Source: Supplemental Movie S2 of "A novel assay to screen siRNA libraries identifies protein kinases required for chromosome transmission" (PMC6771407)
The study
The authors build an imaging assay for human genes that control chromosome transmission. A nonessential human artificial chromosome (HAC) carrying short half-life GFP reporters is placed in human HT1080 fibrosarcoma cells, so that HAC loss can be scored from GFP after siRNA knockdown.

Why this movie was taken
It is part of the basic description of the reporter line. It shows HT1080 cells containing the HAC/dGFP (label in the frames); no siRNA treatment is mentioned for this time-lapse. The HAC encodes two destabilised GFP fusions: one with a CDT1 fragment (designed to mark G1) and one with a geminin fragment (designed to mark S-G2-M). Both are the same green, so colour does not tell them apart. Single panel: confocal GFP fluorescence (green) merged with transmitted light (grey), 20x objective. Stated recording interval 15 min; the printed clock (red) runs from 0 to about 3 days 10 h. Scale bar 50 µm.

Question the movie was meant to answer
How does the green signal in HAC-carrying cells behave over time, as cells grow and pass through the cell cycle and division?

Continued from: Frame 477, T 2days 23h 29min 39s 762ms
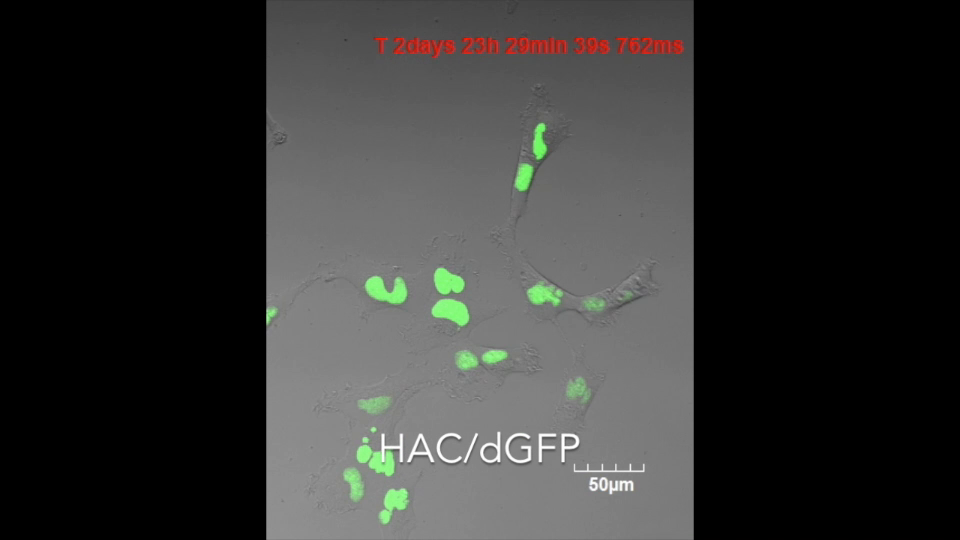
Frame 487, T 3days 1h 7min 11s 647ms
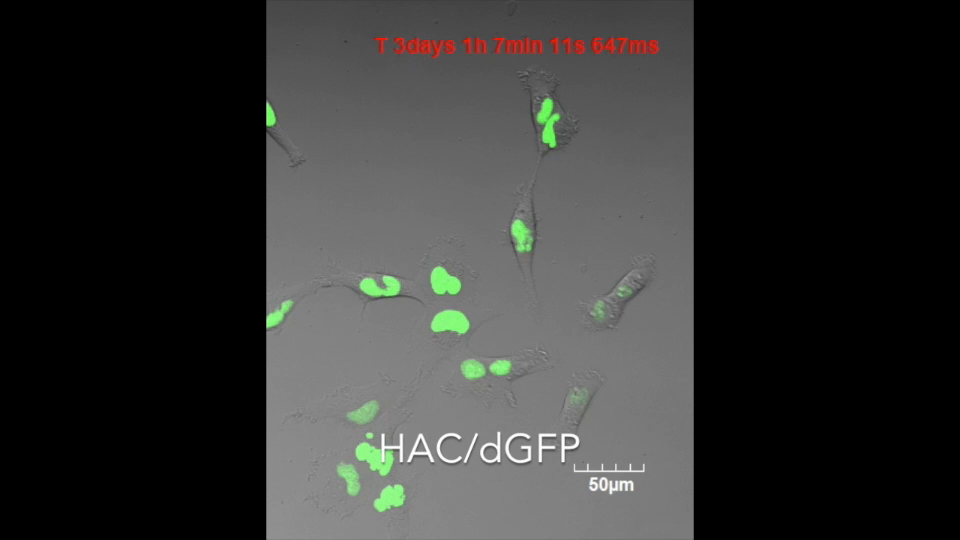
The reporter output is largely steady this interval, and the main activity is migration. The branched group has come apart. Its lobed-nucleus cell stretched its link to the dim neighbour to a thread at 72 h 18 min and had broken it by about 72 h 34 min, then moved toward the bright pair, still joined to it by a thin process. Its nucleus travelled roughly 45 µm in 1.6 h as an intact, lobed body, so the deformity does not prevent motility. Its GFP dipped at about 72 h 2 min while the cell was stretched, then returned within 16 min, again favouring focus or cell height over turnover.

The neighbour left behind drew in to a compact body holding two faint nuclear bodies. The detached lower cell faded, recovered and faded again, so its present dimness is not evidence of HAC loss.

The bright pair's nuclei slid past each other within one compact outline, so a binucleate cell is possible, though overlapping sisters could look similar. The cell with the C-shaped nucleus has abruptly narrowed, perhaps from retraction or the start of mitotic rounding, but its nucleus remains sharply bounded. Another GFP-positive cell has edged into view at the left margin, level with the bright pair. It cannot be traced to the founder, so the field is no longer certain to be a single clone. No cell divided.

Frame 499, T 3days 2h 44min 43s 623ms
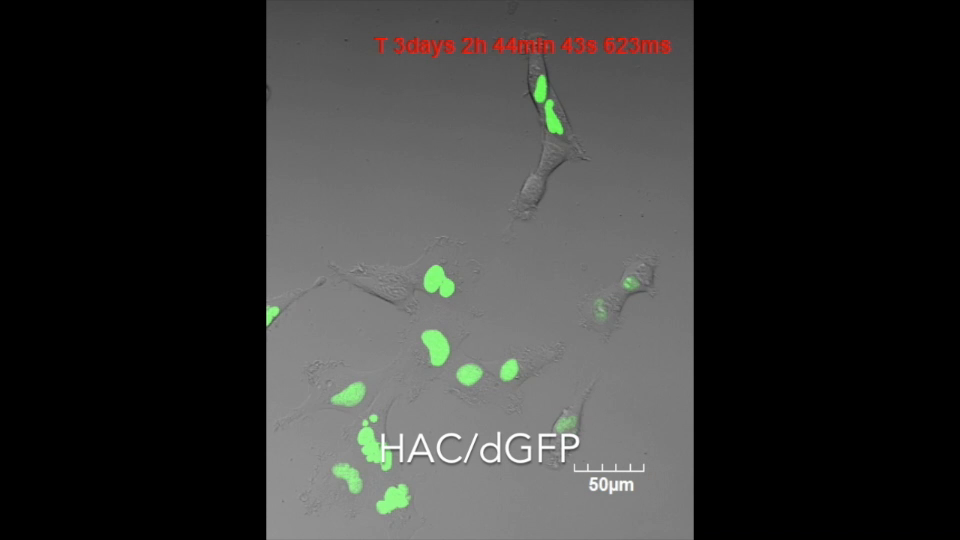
Two more cells have divided, and each switched off its reporter at mitosis. The sharp narrowing of the cell with the C-shaped nucleus was mitotic rounding. By about 73 h 23 min its GFP filled most of the cell, fitting nuclear envelope breakdown, and it persisted until about 73 h 40 min. Within the next 16 min, two separated chromatin plates and a furrow appeared while GFP fell to a trace. That timing fits APC/C destroying the geminin fusion at anaphase. The two-way split also shows that a misshapen nucleus need not prevent bipolar division.

The migrating lobed-nucleus cell was rounding at the same time, but lost its GFP earlier. Still bright at about 73 h 7 min, it was faint by 73 h 23 min as it drew in, and dark by 73 h 56 min with a single chromosome plate and no furrow; it had cleaved by 74 h 12 min. Dilution of a smaller pool at envelope breakdown or focus could explain that earlier loss; early destruction is also possible. Both pairs of daughters are respreading without detectable GFP, too early to score for HAC loss.

The slow pair has climbed toward saturation, supporting HAC retention. The detached lower cell recovered moderate signal, while its neighbour's two faint bodies now sit on either side of a narrow neck, possibly two joined cells.

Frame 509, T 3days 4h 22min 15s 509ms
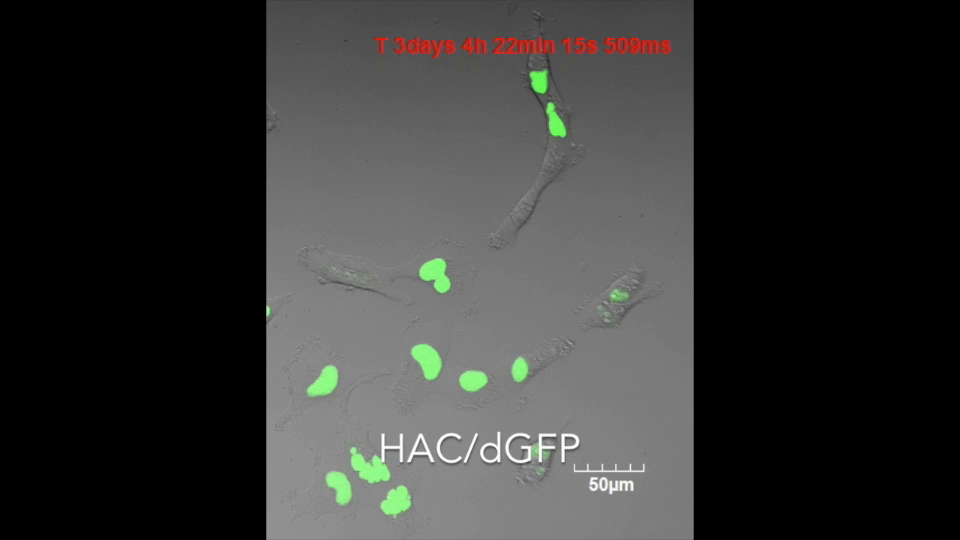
One of the two newborn families has begun rebuilding its reporter, while the other is still in the dark phase. Faint patchy GFP appeared by about 76 h 6 min in the respread cytoplasm beside the bright two-lobed nucleus and persisted 16 min later. That is about 2 h after the furrow, fitting early-G1 synthesis of the CDT1 fusion. The patches overlap in one stretched outline, so I cannot tell whether both daughters have it. The newborns trailing from the bright pair have drawn out into a long, narrow process without detectable GFP. At roughly the same age, they are still too early to score for HAC loss.

Two moderately labelled nuclei in the lower group climbed to near saturation, probably by continued accumulation. The dim neighbour has lost its neck and rejoined into one compact body with two unequal nuclear signals, so my suggestion of two joined cells is weaker; one multinucleate cell or overlapping sisters would fit. The detached lower cell stays weak and patchy. No cell divided.

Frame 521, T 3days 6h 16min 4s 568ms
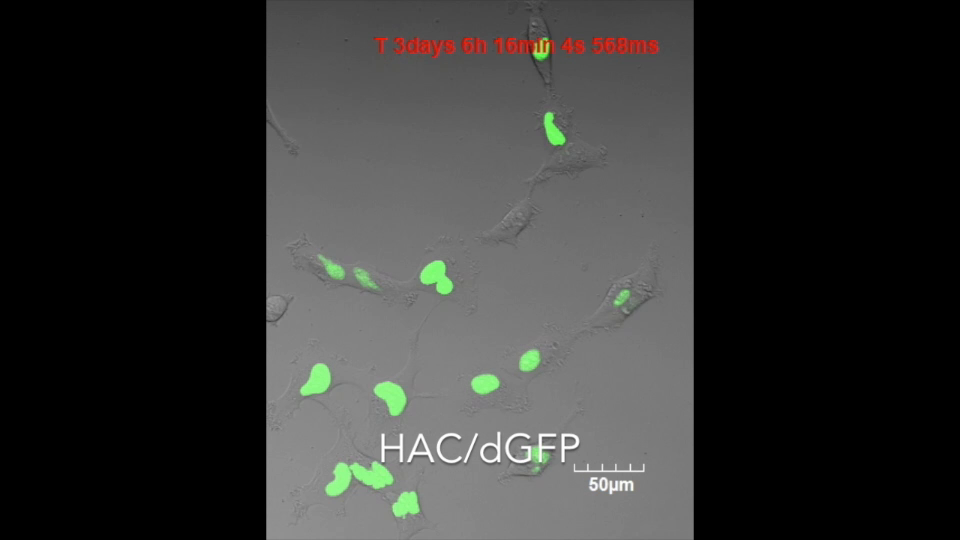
Both daughters in one newborn family now make the reporter, while the other family remains dark. The patchy signal beside the two-lobed nucleus resolved into two separate nuclei by about 77 h 27 min and has brightened steadily, so each daughter probably inherited a HAC. The family trailing from the bright pair has drawn into two bodies joined by a narrow bridge, still without detectable GFP about 4 h after mitosis. That is later than the usual 2–3 h, but the earlier slow pair also recovered late, so this does not yet establish HAC loss.

The cell at the left edge, probably the sister of the former C-shaped-nucleus cell, has gone through mitosis about 3 to 4 h after it. It was rounded by about 76 h 55 min with GFP through it and still labelled at 77 h 27 min. By 77 h 43 min it was round but dark, and a dark body began respreading by about 78 h. A loss within 16 min again fits geminin-fusion destruction by APC/C, though no furrow is visible at the edge of the field.

The bright pair's nuclei have separated into two bodies linked by a thin thread, making my binucleate-cell suggestion unlikely.

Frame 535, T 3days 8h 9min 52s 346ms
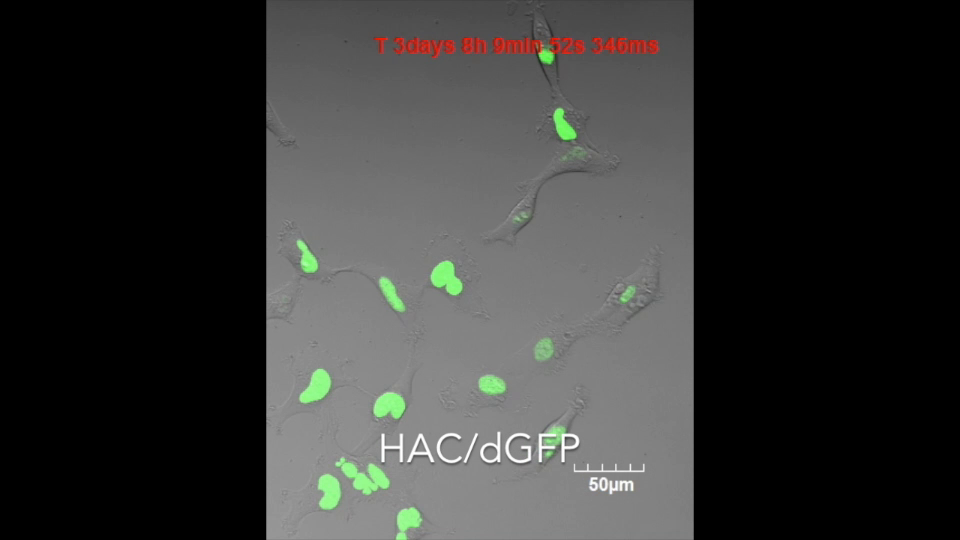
The last dark family has now started making reporter, so its silence was slow recovery rather than HAC loss. Faint, patchy GFP appeared in both bodies trailing from the bright pair by about 79 h 21 min, with perhaps a trace half an hour earlier. That is about 5 h after mitosis, late for early-G1 synthesis of the CDT1 fusion but, as in the slow pair, compatible with HAC inheritance. The other newborn family has climbed toward saturation while its daughters migrated apart.

In the slow pair, the two sisters with oval nuclei, one has dimmed steadily, losing roughly 40% of its signal in about two hours, while the other has dimmed only slightly. Neither lost its nuclear outline or rounded. At about 19 h after birth this is far later than the 8–10 h dips seen in earlier cells. It fits CDT1 destruction at a much delayed S-phase entry, though focus could contribute; a rebound would support the handover.

The rounded left-edge cell has respread and shows at most a trace of GFP, supporting mitotic exit. In the lower group, one lobed nucleus has spread into several bodies, including micronucleus-like fragments, that remain bright, so most pieces probably still retain the fusions.

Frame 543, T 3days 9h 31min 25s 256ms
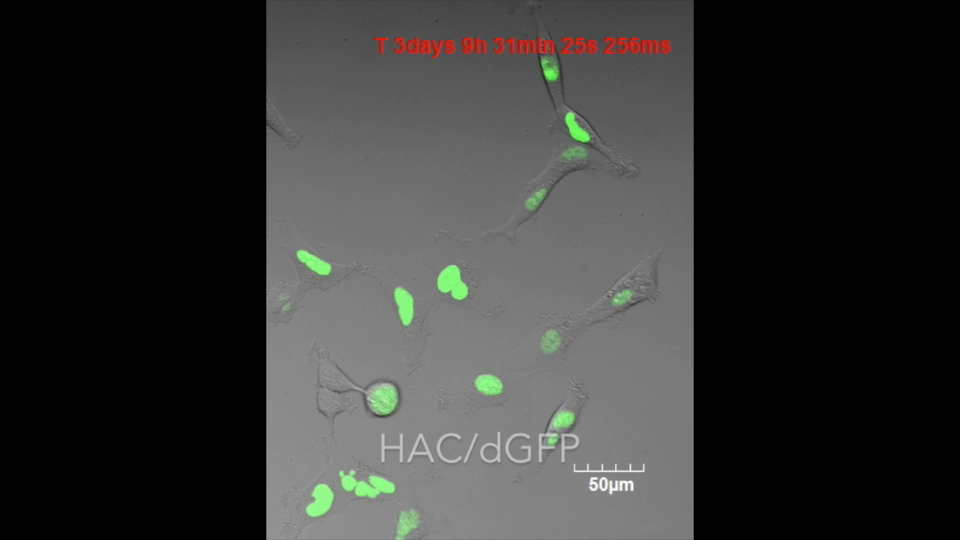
Mitosis has begun in a cluster of cells in the lower group, showing the order of GFP loss clearly. The cell with the bean-shaped nucleus released GFP throughout its still-spread body by about 80 h 26 min, so its nuclear envelope probably broke down before rounding finished. The signal weakened while the cell was round, then vanished by about 81 h 15 min, when two daughters had formed. Dilution and rounding probably explain the first drop; APC/C destruction of the geminin fusion best fits the final loss. This cell was itself born only about 15 h ago, from the parent that had taken about 26 h, so a slow cycle was not passed on here. Its daughters have respread, still dark and too young to score.

Its notched-nucleus neighbour rounded by 81 h 15 min and keeps GFP throughout, fitting mitosis before anaphase. The cell at the lower edge has become diffuse and dimmer, perhaps also from envelope breakdown.

Both daughters of the late family have brightened, strengthening HAC inheritance. Faint signal has returned in the left-edge cell, fitting early G1. The more strongly dimmed oval-nucleus sister has lost further signal, and its partner has only wavered around its earlier level, so the expected geminin rebound has not yet appeared in either.

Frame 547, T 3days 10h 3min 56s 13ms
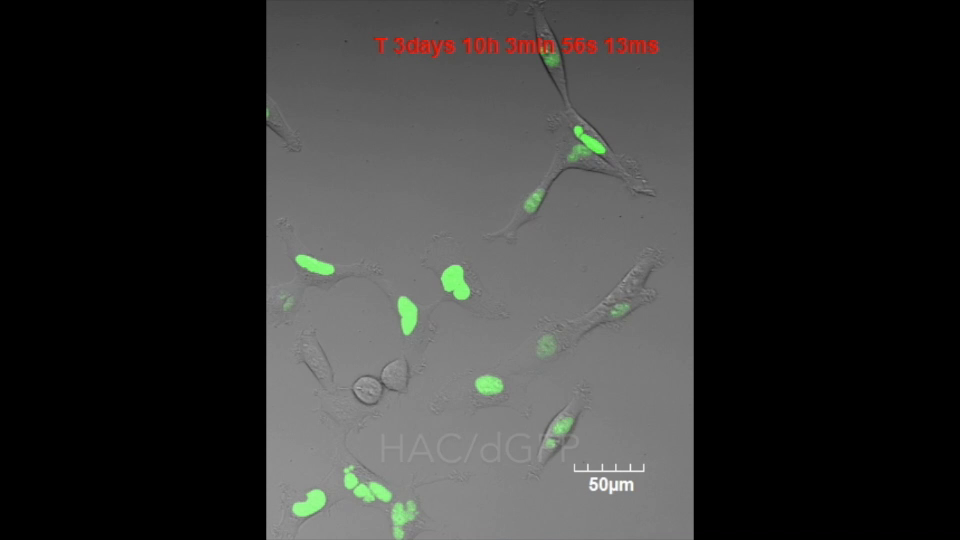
The notched-nucleus cell has completed the mitosis it was entering, and its reporter vanished as it divided. It still held GFP throughout while round at 81 h 31 min. By 81 h 48 min it had become two daughters with only a trace left, and by 82 h 4 min both were dark. So sharp a loss fits APC/C destroying the geminin fusion from anaphase onward. The neighbouring newborn pair is flattening and still dark about an hour after birth, so none of these four can be scored for HAC loss.

The lower-edge cell now shows several bounded, brighter nuclear bodies, so my envelope-breakdown suggestion was probably wrong; focus on a lobed nucleus fits better. The topmost cell brightened, then dimmed within 16 min, again favouring focus over turnover. The dim oval-nucleus sister has not rebounded, while its partner stays bright.

Over 3.4 days, dark phases followed mitosis and GFP usually returned within 1.5–5 h. No cell was convincingly shown to lose the HAC, although the last newborns remain untested.

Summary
HT1080 cells make both GFP fusions from the HAC. Continued signal therefore needs HAC inheritance and fresh synthesis, while cell-cycle proteolysis keeps resetting the level. The founder, strongly labelled at 0 h, released GFP from its nucleus by about 1 h 5 min, cleaved near 1 h 54 min and had two dark daughters by 2 h 26 min. GFP returned by about 3 h 47 min, dipped near 11–12 h and was near saturation again by 14 h 21 min. From known degron behaviour (PMC10958192), this fits geminin-fusion destruction by APC/C at mitotic exit, CDT1-fusion synthesis in G1, its destruction at S-phase entry, then geminin-fusion build-up.

Later divisions (about 21–23 h, 38–43 h, 56–66 h and from 74 h) repeated the dark newborn phase. Cycles were 19–21 h at first, then about 15–26 h. GFP usually returned within 1.5–5 h. Sisters lost synchrony, many nuclei became lobed or fragmented, and cells kept migrating.

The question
The movie answers this partly. Clearly, GFP is cyclic rather than constant: strong and nuclear through much of interphase, spread through the rounded mitotic cell, lost around anaphase and cytokinesis, then rebuilt. The sequences at 0–9 h, 73 h 23 min–73 h 56 min and 81–82 h show this best; the final frame has dark newborns among labelled cells. A dark cell is therefore not necessarily HAC-negative.

The dips 8–10 h after birth support a CDT1-to-geminin handover. In the companion movie of single-fusion cells, geminin-GFP stayed dark for 5–12 h after division, so the earlier return here is probably the CDT1 fusion. CDT1-GFP there was nuclear within half an hour, so the dark newborn gap in HAC cells also implies weak early CDT1 signal. One shared colour, near-saturated signal and focus changes prevent proof. The best loss candidate went dark at about 50–53 h, recovered, and both its daughters made GFP. No cell convincingly lost the HAC, but the HAC was never imaged, few cells were followed, and the last newborns remain unscored.

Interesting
1. Nuclei changed from smooth ovals to lobed or multi-bodied forms from about 31 h, first in an interphase cell, and such cells still divided. Single-fusion cells in the companion movie also had lobed or fragmented nuclei, so the combined reporter is not needed for the deformity. Imaging stress is plausible, since strong illumination prolongs mitosis and delays chromosome alignment in other human cells (PMC10620154); missegregation or faulty envelope reassembly could add to it. The change is clear, its cause unknown. Compare unimaged, low-light and HAC-free cells, using H2B, lamin and centromere markers.

2. One line was slow throughout. The former loss candidate expressed weakly and stayed in mitosis nearly 2 h, against about 1 h for others. Its daughters regained GFP only about 5 h after division, and neither had divided about 21 h after birth. Poor HAC expression, or damage that lengthens the cycle, could explain this. I am confident of the delay, less so of its cause, and a second late family shows it is not unique. Test with z-stacks, separately coloured fusions and live HAC tagging.

3. Some cells kept GFP until anaphase, whereas others, including the former loss candidate, were nearly dark before the furrow or even before rounding. This could mean smaller reporter pools, early degradation or leaky nuclei. Confidence is low. Test with whole-cell GFP quantification, a nuclear-import reporter and APC/C or proteasome inhibition.

